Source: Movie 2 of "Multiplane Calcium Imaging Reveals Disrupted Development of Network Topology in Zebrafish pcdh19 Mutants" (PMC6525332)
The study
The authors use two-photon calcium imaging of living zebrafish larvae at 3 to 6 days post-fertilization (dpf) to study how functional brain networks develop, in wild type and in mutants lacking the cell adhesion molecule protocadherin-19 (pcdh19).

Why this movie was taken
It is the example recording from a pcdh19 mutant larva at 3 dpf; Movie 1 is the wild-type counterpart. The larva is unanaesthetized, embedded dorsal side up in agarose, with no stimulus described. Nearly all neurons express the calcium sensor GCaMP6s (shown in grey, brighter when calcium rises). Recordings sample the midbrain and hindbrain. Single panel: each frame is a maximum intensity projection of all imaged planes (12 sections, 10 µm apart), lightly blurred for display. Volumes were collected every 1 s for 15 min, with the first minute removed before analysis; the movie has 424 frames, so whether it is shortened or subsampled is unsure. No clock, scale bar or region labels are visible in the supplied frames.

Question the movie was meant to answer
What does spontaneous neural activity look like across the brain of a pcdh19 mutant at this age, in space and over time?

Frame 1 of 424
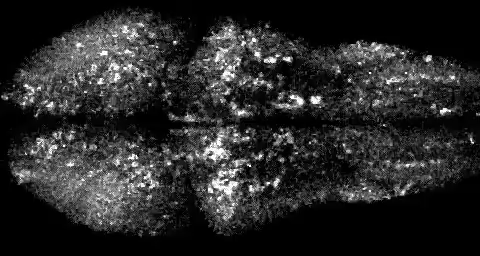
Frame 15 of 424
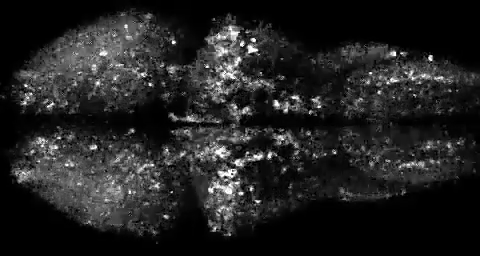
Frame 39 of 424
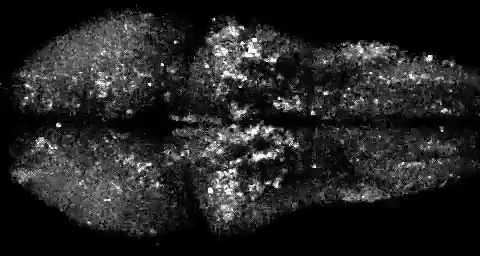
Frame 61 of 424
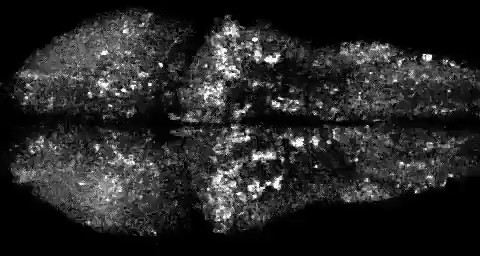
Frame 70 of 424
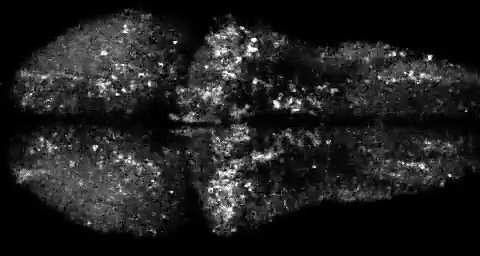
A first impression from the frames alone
A one-sided ladder of evenly spaced paramedian clusters brightens in several frames, mostly with the bilateral lateral bursts, on the side the faster alternator favours. Two or three compact clusters in a lengthwise row beside the midline become very bright together. At frame 1 they are on the side opposite the oblique row. At frames 61, 97 and 133 they are on the row's side. Frames 1, 61 and 97 fall within the joint lateral anterior bursts recorded in the notes; frame 133 does not. The row is bright at 61, 97 and 133 and weak at 1, so in these four frames the ladder is on the side the alternator favours. Established background: in older larvae, segmentally spaced medial reticulospinal clusters steer turns, and an anterior hindbrain alternator biases turn direction. Inference: these may be attempted turns, with a symmetric lateral command and a lateralized steering output already linked to the alternator at 3 dpf. Four frames are few, and cells in this area also stay active later when the row is silent (frames 375 and 399), so the link may be loose or may hold only for the sharp bursts.

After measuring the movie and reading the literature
One-sided hindbrain cell clusters flare in young larvae
In two 3-day-old zebrafish, a pair of small cell clusters beside the hindbrain midline flares on one side at a time, loosely in step with the nearby left-right alternating circuit but not predicted by its state beforehand, and what movement this serves is unknown.

Against the finding first: prior alternator state does not predict which side flares (6 of 20 mutant episodes, 7 of 18 wild type), the lateral link is not significant, and no tail or eye was recorded, so turns are untested.

In older zebrafish larvae, an alternating left-right circuit in rhombomeres 2-3 biases turning and gaze, and directional premotor cells lie behind it in rhombomeres 4-6. The first reader saw a one-sided "ladder" of clusters behind such an alternator and proposed attempted turns already linked to it at 3 dpf.

The ladder is real. In 4 of 4 named frames one side reads 133-155 and the other 43-62. The light sits on the rungs with dark gaps, and image movement stays under 1 px. Two rungs form the unit (r = 0.91 and 0.71 on the two sides); spacing is only roughly even. A matching two-cluster unit exists in wild type, so 2 of 2 larvae have it and it is not a mutant oddity. Five of six strong mutant episodes are on the same side.

The alternator link is loose. During bursts, ladder and same-sided row go together more than shifted controls in the mutant frame by frame (r = 0.22, p = 0.03), by regression at every detrending window, and in the strongest episodes (7 of 9 or 9 of 9, depending on detrending). But 12 of 20 moderate episodes is not significant, nor is the lag-corrected test, and the bottom ladder alone shows no relation. Wild type has the same sign, with tests passing or failing by threshold. A 90% link would have been caught 94% of the time, a 70% link only 32%. The row's early bottom bias also makes matches cheap.

Lateral bursts dissociate: 3 of 8 have no ladder, and two strong ladder bursts have no lateral burst. A slower anterior alternator on the opposite side is a comparable partner (15 of 20 mutant episodes, p = 0.04; 12 of 18 in wild type, p = 0.13), but it is not mirror symmetric in the mutant, so it is a lead only.

Candidates are turning neurons, abducens and saccade-related cells. Bursts of 7-13 frames suit sustained gaze or mixed premotor activity better than single turns; this is inference. None of the nine source figures plots the pattern. The nearest work, Dunn 2016, describes the same regions in older larvae. This is a younger example of a known kind, of modest interest.

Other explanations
Rivals 1-3 subdivide the 70% above.

1. Attempted turns via spinal projection neurons RoV3/MiV1/MiV2 (about 20%). For: paramedian, one-sided, some bursts during lateral bursts. Against: strong bursts last 7-13 frames (about 14-26 s if the film spans 14 min; frame time inferred), while these neurons peak almost instantly at a turn; lateral link not shown.

2. Gaze: abducens and neighbours, rhombomeres 5/6 (about 25%). For: place, long holds, anterior oscillator paces gaze in older larvae. Against: no eye record, depth lost, loose row link.

3. Other or mixed Rh4-6 premotor cells (about 25%). Fits the loose link; nothing specific in favour.

4. Slow anterior alternator on the opposite side is the real partner (not exclusive with 1-3; about 35% that this link is real). For: mutant 15/20 episodes, p = 0.04; bottom ladder vs opposite block r = 0.49, p < 0.01; wild type 12/18, p = 0.13, rising to 15/17, p_mean 0.02, for strong episodes with the long window; wild-type lag-corrected r = 0.39, p < 0.01. Against: mutant top ladder vs opposite block r = 0.00; mutant strong episodes only 5/9; depends on threshold and half; many tests.

5. Chance agreement of slow rhythms (about 30% for the row link). For: many tests, few cycles, bottom-biased row early. Against: same sign in both halves of both larvae.

6. Motion, compression or global flash: under 3%.

7. Mutant-specific or seizure-like activity: under 5%.

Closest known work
NEAREST: PMC4841782 (Dunn 2016; passages read). Same: ARTR in rhombomeres 2-3 with medial and lateral clusters, plus directionally tuned cells in Rh4-6 and near reticulospinal neurons. Differs: 5-7 dpf in the fictive recordings, swimming recorded, Rh4-6 described as diffuse. Left as new: a compact two-cluster unit seen at 3 dpf in one wild-type and one mutant larva.

PMC3752323 (Huang 2013; passages read). Same: three paired ventromedial nuclei tuned to ipsilateral turns, including spontaneous ones. Differs: backfilled, motor nerve recorded.

PMC5608914 (Wolf 2017; passages read). Same: rostral oscillator pacing gaze and swim orientation, with bilateral Rh4-6 clusters. Differs: eye and tail recorded.

PMC6936144 (Brysch 2019; passages read) and PMC8209155 (Leyden 2021; passages read). Same: abducens in rhombomeres 5/6, ipsiversive saccade cells in 4-6. Differ: 5-7 dpf, eye movements recorded.

PMC10166860 (Petrucco 2023; passages read). Rhombomere 1 heading network, 6-9 dpf; relevant only to the slow alternator.

Nine searches gave no description at 3 dpf or in pcdh19 mutants; they cover only titles and abstracts of open papers.

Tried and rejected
Prior row state predicts ladder side: not significant in either larva at any threshold. Lateral bursts drive the ladder: not significant. Row-by-anterior interaction: nil. By-side regression: the row effect comes more from the weak top ladder (0.27, p = 0.03) than the bottom (0.10, p = 0.34), against a simple symmetric reading. Ladder drives switches of the slow alternator: r = -0.02 in the mutant; -0.25 in wild type, the wrong sign. Undetrended traces give a stronger row link (0.36) but share slow drift. Detrending choice matters: a 161-frame window favours the row link more than 61-81 frames do. Inferior olive: considered because of the crossed correlation, but the site looks too rostral (inference).

